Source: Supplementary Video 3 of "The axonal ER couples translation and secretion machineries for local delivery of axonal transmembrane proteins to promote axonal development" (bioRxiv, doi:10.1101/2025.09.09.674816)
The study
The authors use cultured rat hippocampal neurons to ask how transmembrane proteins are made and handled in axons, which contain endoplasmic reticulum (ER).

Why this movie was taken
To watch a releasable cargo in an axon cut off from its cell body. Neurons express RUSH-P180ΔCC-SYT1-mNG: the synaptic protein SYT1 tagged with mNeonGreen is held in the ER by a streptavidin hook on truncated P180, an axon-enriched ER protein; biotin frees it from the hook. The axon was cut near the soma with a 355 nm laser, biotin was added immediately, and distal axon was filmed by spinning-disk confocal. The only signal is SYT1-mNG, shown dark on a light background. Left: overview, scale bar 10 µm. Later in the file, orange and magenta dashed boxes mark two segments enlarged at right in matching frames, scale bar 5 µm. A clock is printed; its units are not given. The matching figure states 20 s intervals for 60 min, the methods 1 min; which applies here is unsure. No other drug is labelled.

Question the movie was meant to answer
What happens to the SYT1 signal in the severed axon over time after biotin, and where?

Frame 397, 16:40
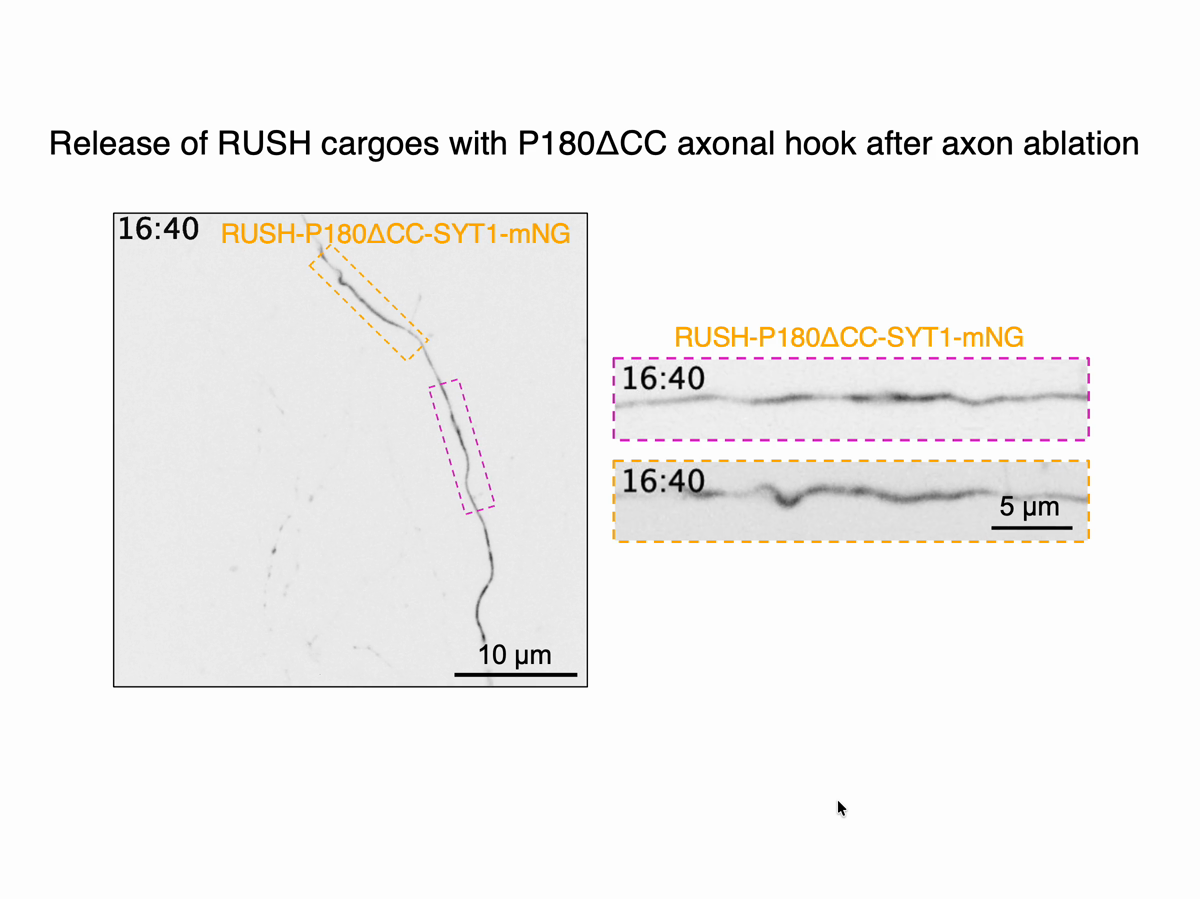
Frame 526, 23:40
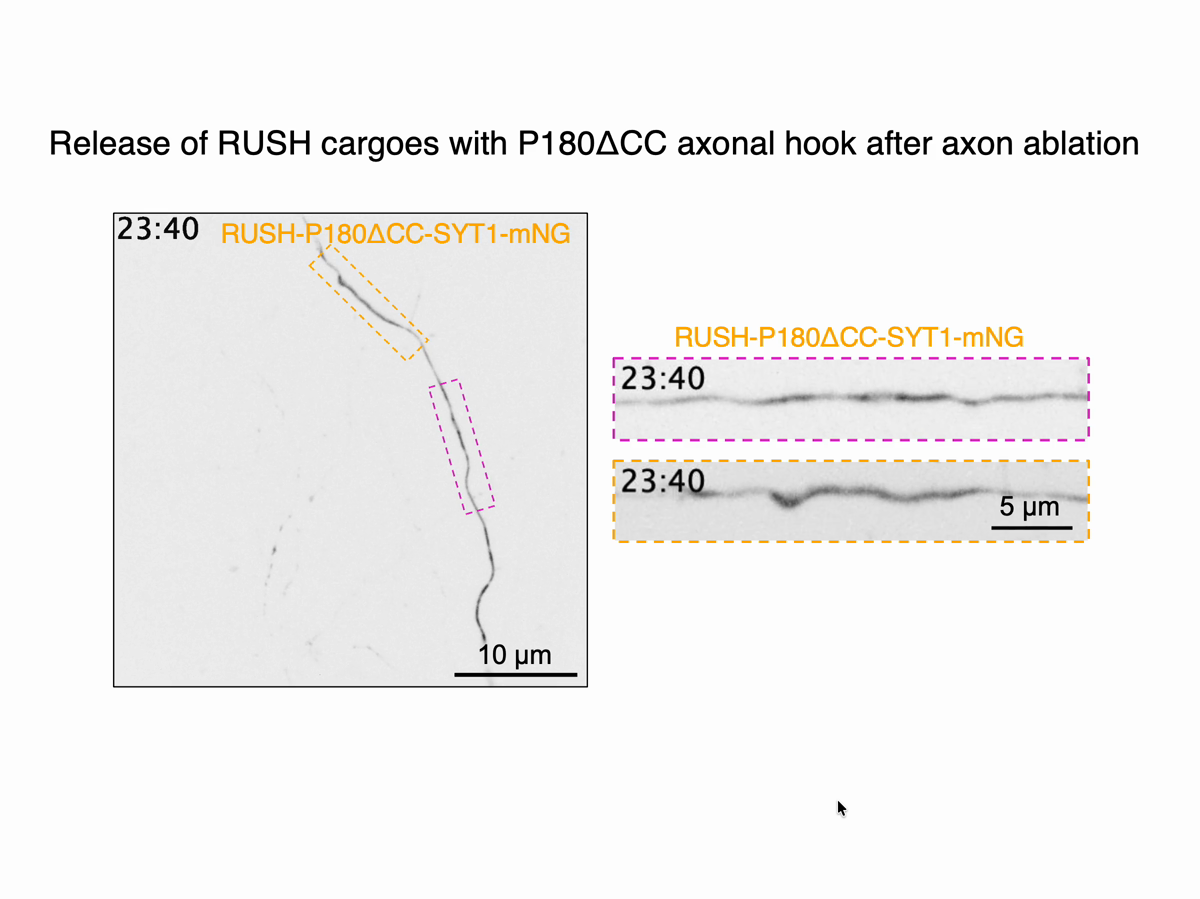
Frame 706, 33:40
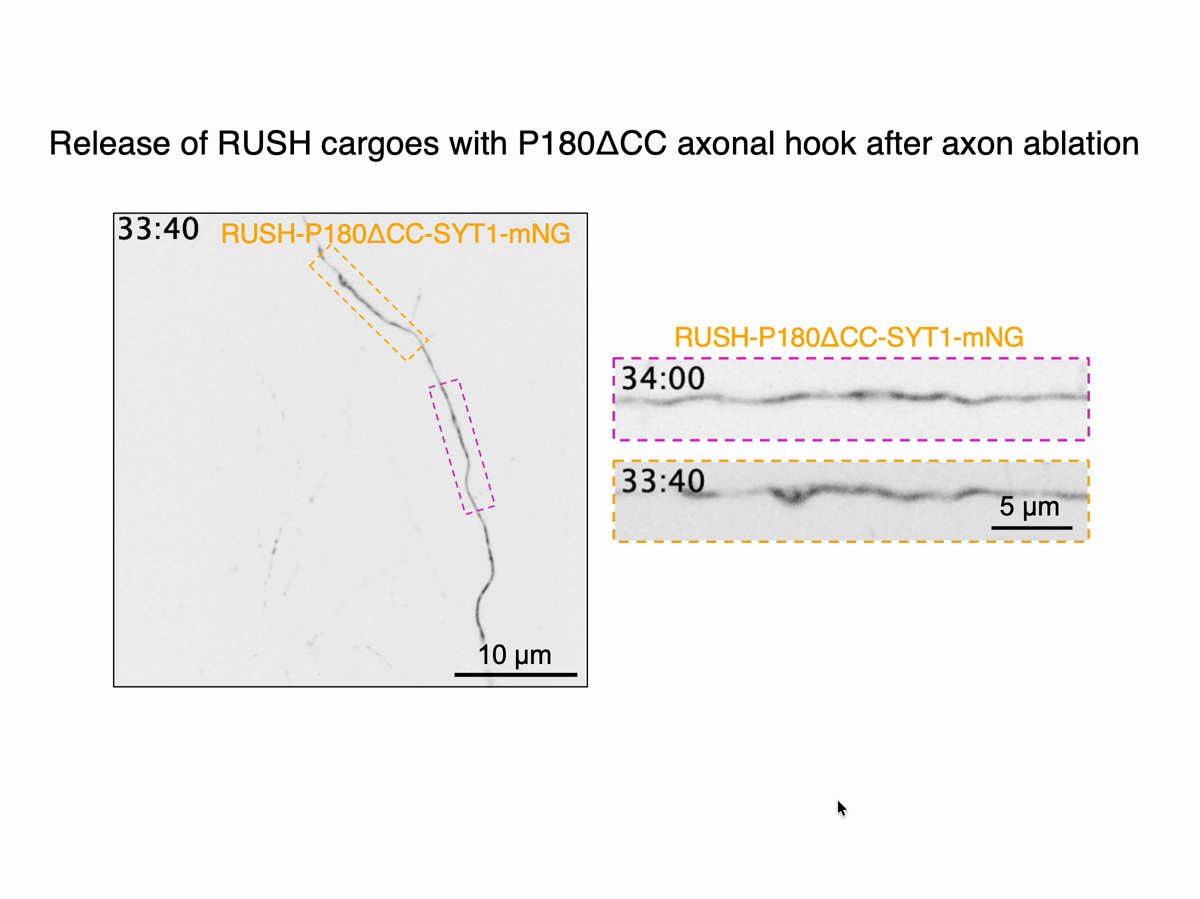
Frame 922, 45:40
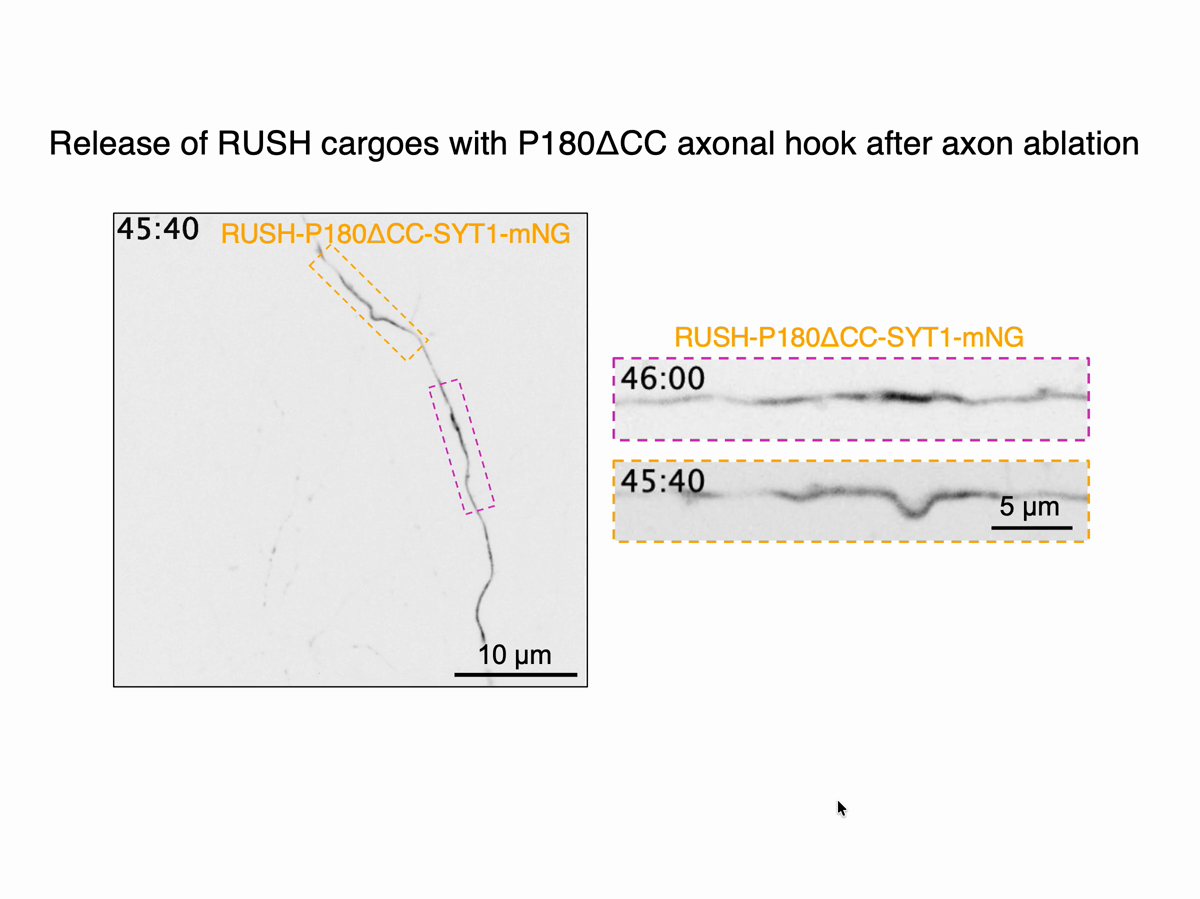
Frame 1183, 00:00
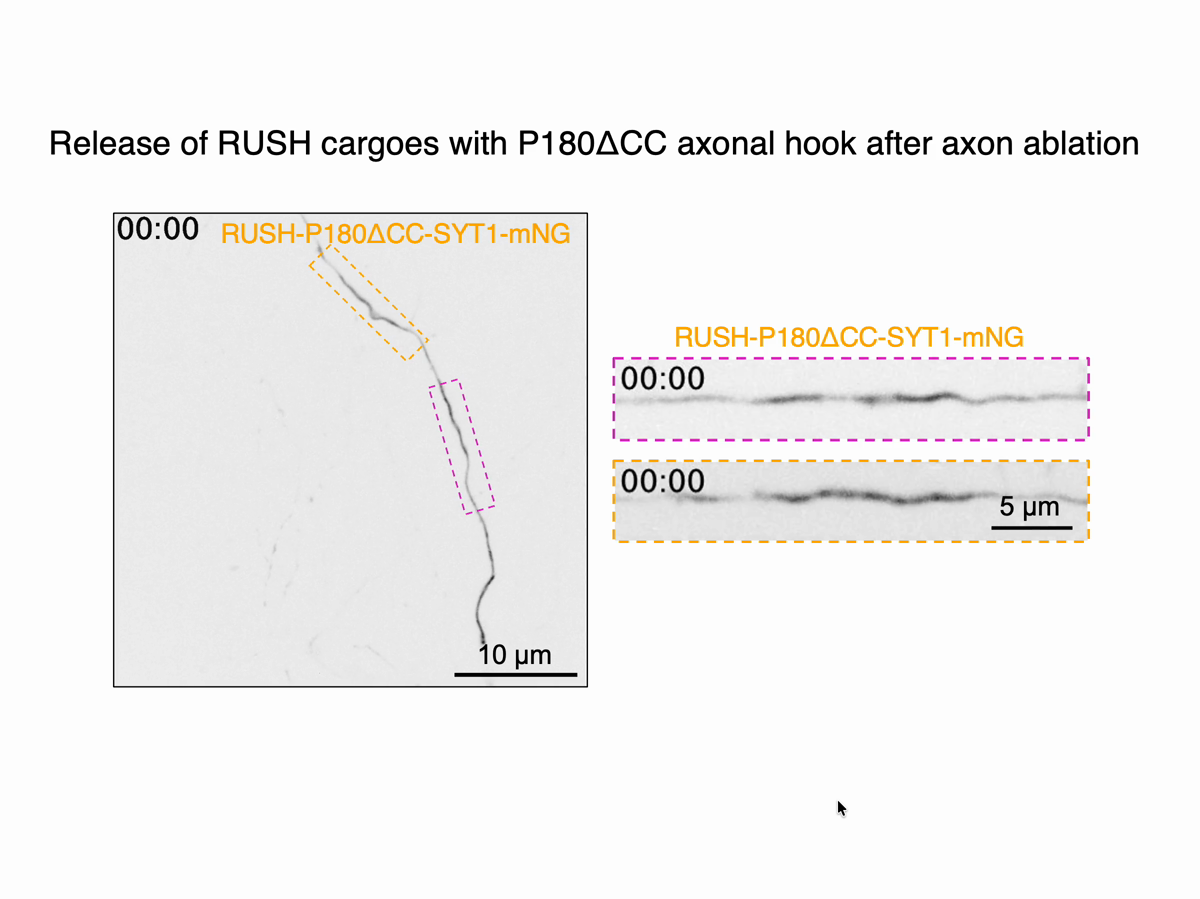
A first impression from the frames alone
A large SYT1 patch arrives from the opposite side, shuttles for about 20 minutes, then thins into the strand. Seen: no compact patch exists at 38:00, but a dense patch fills the middle by 39:20-39:40. An elongated dense stretch was beyond the segment at 38:40. The notes measured a segment gain of about a fifth. The patch moves back and forth over about its own length and is no longer distinct by 59:20. Its direction is opposite to the small carriers. Inference: it may be a dynein-driven endosome, lysosome, autophagosome or vesicle cluster. Its final thinning is unusual for a solid organelle and could mean dispersal into small vesicles, tubulation, or return of material to strand-like membrane.

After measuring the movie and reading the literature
Long SYT1 patch appears, shuttles and dims
In one axon cut from its cell body, a bright SYT1-rich stretch about 3 µm long appears within one 20 s interval, probably after travelling along the axon, then rests, jumps back and forth and unevenly loses about half its signal before sliding on as a pale stretch.

The tests that would name this structure are missing: there is no second marker, no soma direction and no imaging faster than 20 s. What follows rests on one patch, and two long bodies, in one axon.

A freshly released synaptic protein should leave axonal ER in small carriers if secretion is local. Here something larger is present. At 39:20 a SYT1-rich stretch about 3 µm long is suddenly in the magenta segment, adding about thirteen times the baseline scatter. The strand to its right stays steady and no equal loss appears beside it, so focus change and bunching from the immediate flanks are poor explanations.

Following the whole axon suggests a route. Long bodies lie about 30 µm away at 38:40 and 13 µm away at 39:00, both toward the bottom end. Their signal is unequal (4,020, 1,930 and then 7,320) and nothing stands out at 38:20, so calling them one object is inference. If it is one, 0.7-0.8 µm/s is ordinary motor speed. A second long body enters from the same end at about 52 min and also stalls: two of two. At least three puncta go the other way. Without a marked soma, the reader's dynein idea cannot be tested.

The patch stays nearly still for four minutes, then jumps about for some fifteen. Its added signal ends at about half the arrival value, but unevenly: it rises to 58-63k, falls to 34-36k, rebounds to 44k and ends at 22-25k. Passing puncta explain some peaks. At the end it slides left as a pale stretch rather than dissolving in place.

The best reading is an elongated SYT1 carrier or vesicle train. ER drawn along by another organelle is the main rival; the paler centre, the rebound and a stationary stretch of similar length that appears in the uncut-axon movie all suit it. No long body moves in that movie, but it is one axon at 1-min frames.

Fig. 2i arrows this very patch at 54:00-55:40 among 'new cargo exiting the axonal ER'. The movie shows it was in the segment fifteen minutes earlier and probably came from outside. The Discussion's statement that long-range transport was not observed and the count rule merit a second look. Local exit is not refuted.

Elongated aggregates carrying synaptotagmin are known in these axons, as are mobile clusters. This is a real, modest new case of a known kind. The movie's scale bars also disagree about 2.8-fold.

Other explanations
1) ER bunched or drawn along by a moving mitochondrion or endosome, SYT1 still in ER (about 25%). For: about 3 µm long, often denser at both ends with a paler centre, settles beside pre-existing dense strand, ends looking like strand; rebounding signal suits reversible bunching; Video 2 shows a stationary dense stretch of similar length. Against: no equal flank loss; a bright body appears to cross about 30 µm in 40 s.
2) Autophagosome or lysosome (about 8%). For: stop-and-go movement. Against: very long and dims gradually. No marker.
3) Local budding inside the magenta segment, the literal reading of Fig. 2i (about 5%). Against: the gain comes in one step after bodies are seen outside it. Budding elsewhere in this axon, including s=305-340, is not excluded.
4) Focus, drift, display or splice (under 2%). Against: right-hand strand steady, background fixed at 233, overview and inset agree. For caution: the left strand widens at 40-41 min (6.3 to 8.7 px), coinciding with a passing punctum and local bending; a few pixels reach near black (at most 19 in a frame).

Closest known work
Nearest: PMC6971973 (opened). Immunogold EM of young rat hippocampal axons: synaptic vesicle membrane proteins, synaptotagmin included, lie on tubular and vesicular transport aggregates 0.2-2 µm long, sometimes longer; it cites earlier live imaging of mobile packets. Same: protein family, cell type, elongated form. Differs: fixed, uncut, no ER release, no dimming. Left as new: a several-µm SYT1 body after ER release in a severed axon, its stalls, jumps and dimming, in 1 axon.
PMC7478246 (opened): vesicle-protein carriers move both ways at about 2 µm/s anterograde; larger bright clusters are mostly static or move short distances slowly. Differs: no long body crossing tens of µm.
PMC3512030 (opened): syn-GFP packets in cortical basket-cell axons at 20 s intervals appear, disappear and split, often at the same sites. Differs: cell type, boutons, no cut.
PMC2908741 (title and abstract only): vesicle superpool shared between terminals.
Seven searches gave no paper describing such a body after ER release in a cut axon; the search covers open titles and abstracts only.

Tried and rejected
Focus change. Display or background jump. Strand bunching from the immediate flanks (no matching loss; the left flank rises with a separate punctum). Bleaching as the whole cause of dimming, though baseline change under the patch itself cannot be measured. Budding of a punctum from the patch at 45:00-45:40: patch drops about 10-17k and 4-10k appears to its right, but a punctum had come from the left at 40-43 min and patch signal then rose, so passage through is at least as likely; neither is shown. A punctum at 54:40-55:20 passes without stopping. Dissolution in place at the end: replaced by leftward slide plus dimming. Overview bar rejected for speed. Smooth thinning rejected: signal rebounds at about 51 min.

